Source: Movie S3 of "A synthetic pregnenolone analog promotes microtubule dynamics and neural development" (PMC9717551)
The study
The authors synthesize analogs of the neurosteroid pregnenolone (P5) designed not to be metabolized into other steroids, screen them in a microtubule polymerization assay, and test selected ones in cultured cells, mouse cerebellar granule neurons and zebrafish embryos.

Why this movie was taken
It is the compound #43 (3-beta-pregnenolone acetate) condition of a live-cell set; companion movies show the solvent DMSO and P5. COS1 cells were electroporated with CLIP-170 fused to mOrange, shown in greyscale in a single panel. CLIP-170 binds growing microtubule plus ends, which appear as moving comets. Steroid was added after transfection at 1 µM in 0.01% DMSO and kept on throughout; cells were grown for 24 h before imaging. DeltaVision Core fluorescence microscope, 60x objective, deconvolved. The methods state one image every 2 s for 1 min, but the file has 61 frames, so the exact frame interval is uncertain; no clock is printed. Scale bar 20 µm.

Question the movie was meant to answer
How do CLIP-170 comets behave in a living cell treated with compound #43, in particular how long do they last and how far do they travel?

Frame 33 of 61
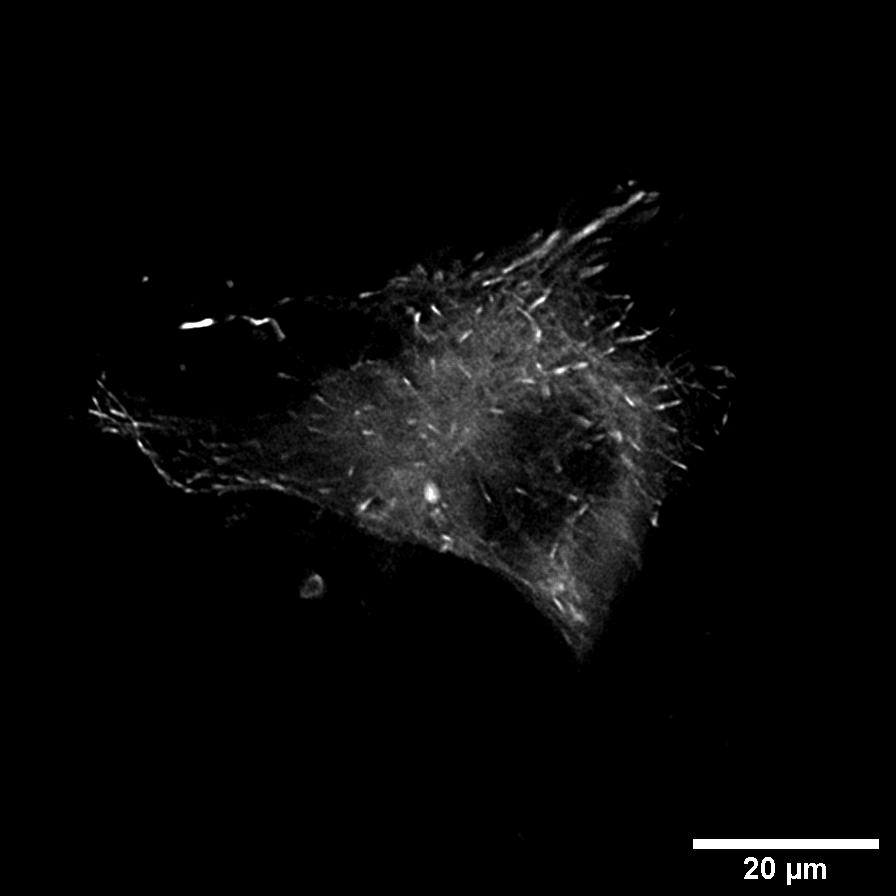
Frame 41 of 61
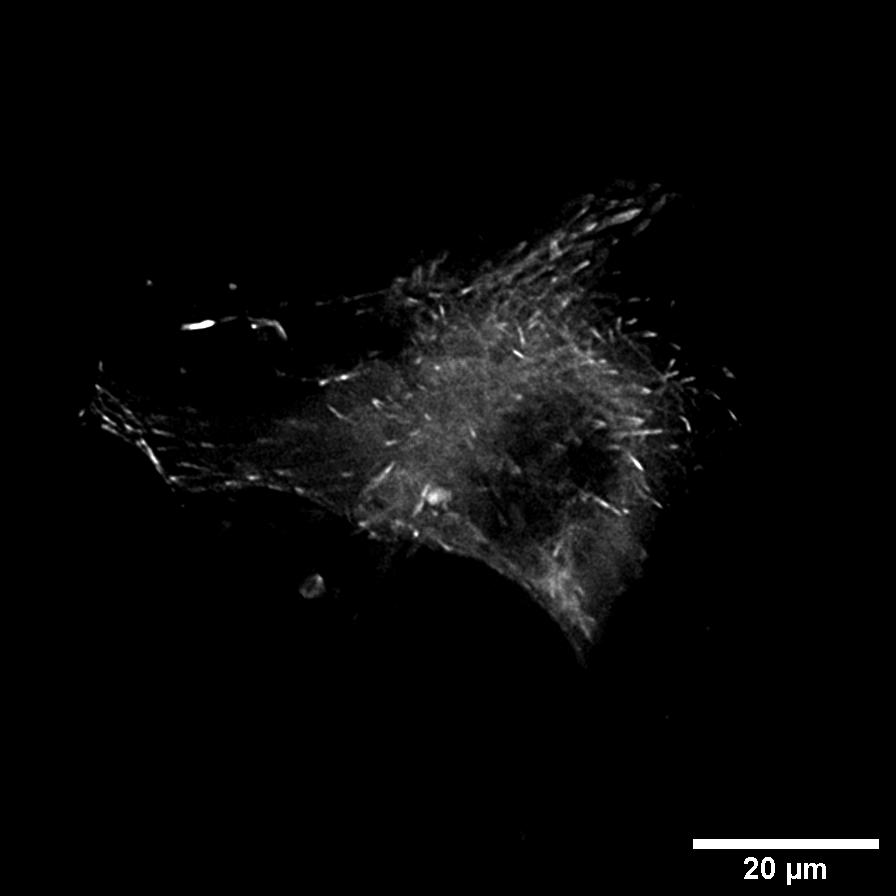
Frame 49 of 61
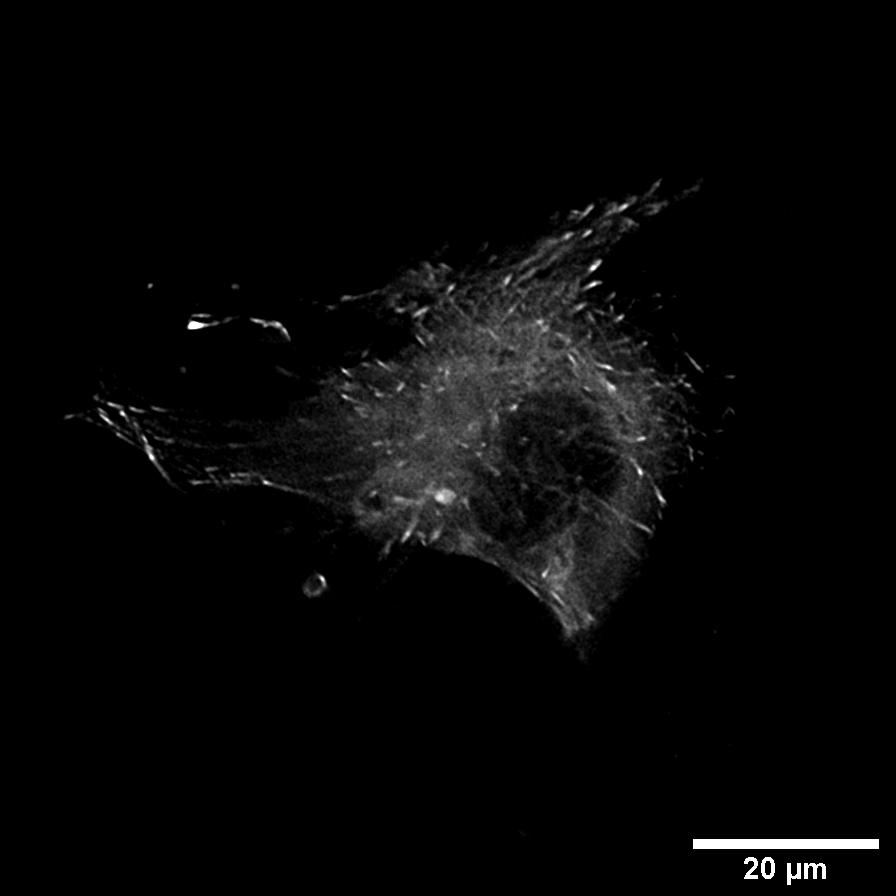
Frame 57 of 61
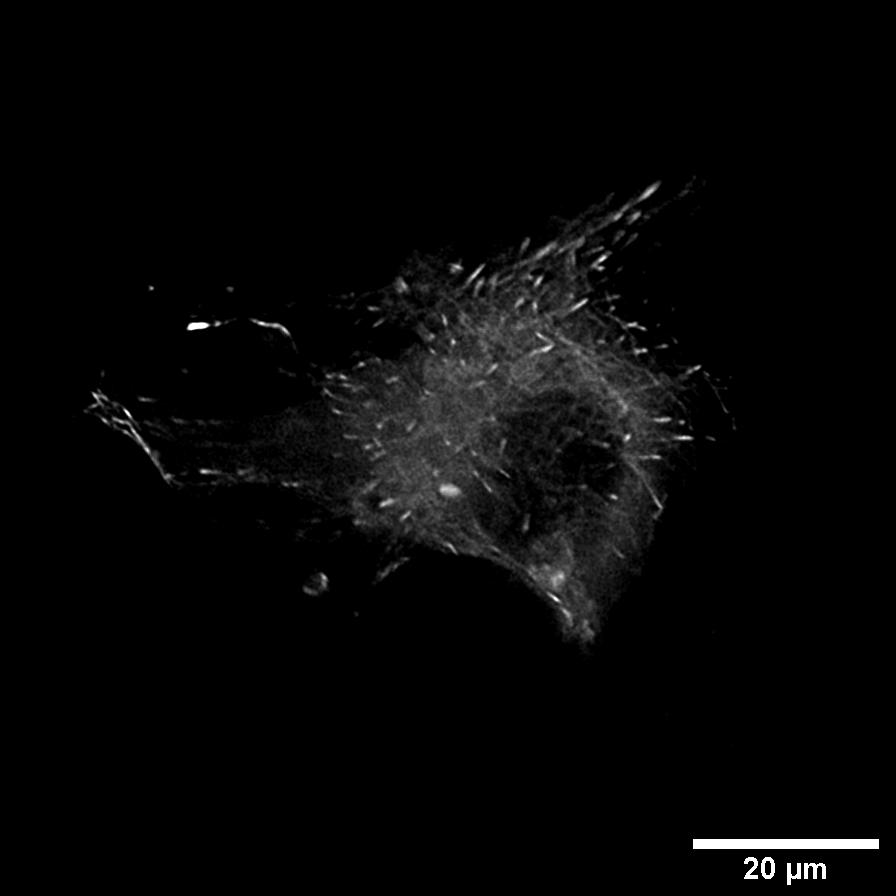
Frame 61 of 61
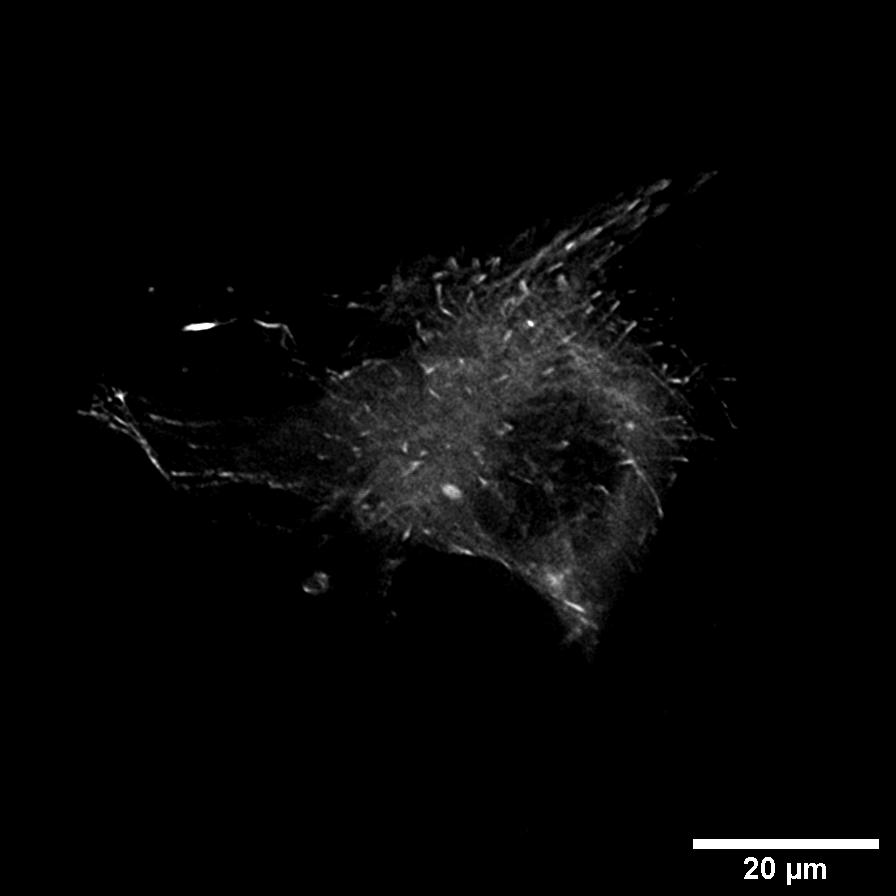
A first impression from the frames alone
CLIP-170 body is drawn out by arriving plus ends, then rounds up with a turned long axis and moves faster toward the nucleus. Seen: the body is compact and roughly upright or slightly tilted until about frame 37. Comets and streaks join its flank in frames 38-45 and its outline becomes irregular. From about frame 49 it is compact again, but elongated across its earlier axis. By eye, most of its drift toward the nucleus (about 3 µm in total) comes after the encounter. Known: CLIP-170 patches in other overexpressing cells deform when comets pass (cited in note 0). Inference: growing ends or motors may reshape and also displace a soft body. The notes cover the deformation but not the turned axis or the timing of the drift.

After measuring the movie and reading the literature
Bright CLIP-170 blob turns and shifts after contacts
In one cell, a 2-micrometre blob of a microtubule-tip protein changed the direction of its long axis and slid about 2 micrometres toward the nucleus around the time growing microtubule tips touched it, but one event cannot show that the tips caused it.

What cannot be claimed comes first: that microtubule tips caused this. It is one body in one cell, no microtubule colour or z-stack exists, and across 61 frames contact predicts neither movement nor turning.

What is seen is real. The cell carries one bright CLIP-170 body, about 2 x 1.3 um, between nucleus and lower border. Up to frame 37 its axis is upright or slightly tilted (window means 91-114 degrees). Streaks touch its left flank from frames 37-39 and the outline becomes irregular. From frame 52 it is a smooth ovoid whose axis lies at 153-176 degrees in every setting tried. Between 38 and 51 the axis depends on threshold, because comets merge with the outline, so the start of the turn is not fixed. It ends compact but no rounder. A rigid tumble in three dimensions is not excluded.

The body approached the nucleus by 1.03 um in frames 1-37 and 2.15 um afterwards, fastest at 45-52. Nuclear edges moved by -2.6 to +4.6 px against 20 px for the body, but nearby cytoplasm moved 6-8 px the same way. The refuting condition, equal movement, is not met; perhaps a third of the drift is shared.

The comets do not behave quite as the reader wrote. The left streak lengthens away from the body. Another comet crosses over the nucleus and meets the right side at 45-46, and the fastest drift follows. Capture and a pull toward the minus end is therefore possible, helped by the dynactin and LIS1 known in such patches. Against it, the best fit starts the drift at frame 35, before any contact; flank contact is nearly absent during the fastest drift; directions differ by 9-21 degrees; the comet may have grown past; and an equally strong contact at 15-19 gave only a slight tilt.

Of five DMSO bodies tracked, at least one travels over 3 um back and forth and may also change axis. Nothing here is specific to #43. The P5 movie was viewed in four frames only.

The source paper plots comet lifetime and track length in Fig. 3. The nearest paper opened, PMC8664194, already reports comets deforming CLIP-170 patches. What remains is one lasting turn with a displacement near contact: a new case of a known kind. Two-colour z-stacks over many bodies, contacts scored blind, and dynein inhibition would decide.

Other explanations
1. Ordinary motor or cytoskeletal motion, contacts coincidental: about 30%. For: mobile DMSO body; no contact correlation; possible onset at 35. Against: the turn falls in the contact window.
2. Minus-end-directed pull by the comet arriving from the nucleus side (narrow form of the main reading): about 15%. For: fastest drift at 45-52 follows the contact at 45-46. Against: body direction (-12 deg) differs by about 9 deg from the comet's last frames and 21 deg from its whole path; 'toward the nucleus' would give much the same direction; a streak leaves to the left from frame 45-46, so the end may have grown past the body; drift was already 0.094 um/frame.
3. Rigid tumbling or defocus instead of reshaping: about 20% for the turn, can combine with others. For: single plane, same aspect ratio before and after. Against: irregular outline and tail at 45-46. Not excluded.
4. Whole-cell or nuclear shift as sole cause: under 5%; as partial contributor, likely (up to about a third to 40%).
5. Outline artefact from overlapping comets: likely for the unstable axis at 38-51, not for the stable axis at 52-61.
6. Effect of #43: cannot be tested with one cell.
7. Body is an aggregate, vesicle or centrosome-linked structure: open; no marker.

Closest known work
Nearest, opened: PMC8664194. Overexpressed GFP-CLIP-170 patches in NIH3T3 cells behave as condensates; 'it is common to see CLIP-170-labeled +TIP comets travel through and deform the CLIP-170 patches'; fusion, fission, FRAP half-time 8.6 s; p150, LIS1, EB1 and tubulin included. Same: CLIP-170 bodies deformed by comets. Left as new: a lasting change of long axis and a displacement timed near contact, in 1 body; no patch motion was found in the passages read, but its movies were not viewable here.
Abstract only: PMC9106579 (microtubules denser near stress granules); PMC9859758 (yeast +TIP body as liquid coupling device); PMC5686545 (reconstituted dynein at plus ends).
From memory, a lead only: CLIP-170-dependent capture of organelles starting minus-end transport; the id tried was not in the open collection.

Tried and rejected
First crop missed the body; replaced by checks. First nuclear-edge measure hit its search limit at 440 px; replaced by half-maximum edges. The +5 px whole-nucleus jump is reported, not discarded. Phase correlation failed on a library argument. Contact correlation negative; no time lags tested. DMSO B1 and B2 tracks end on the same body, so the mobile body's motion is taken from panels. The incoming comet was followed by local maxima, weak at some frames, supported by the kymograph. 'Drawn out by arriving ends' and 'rounds up' from the reader's title were not upheld as worded.

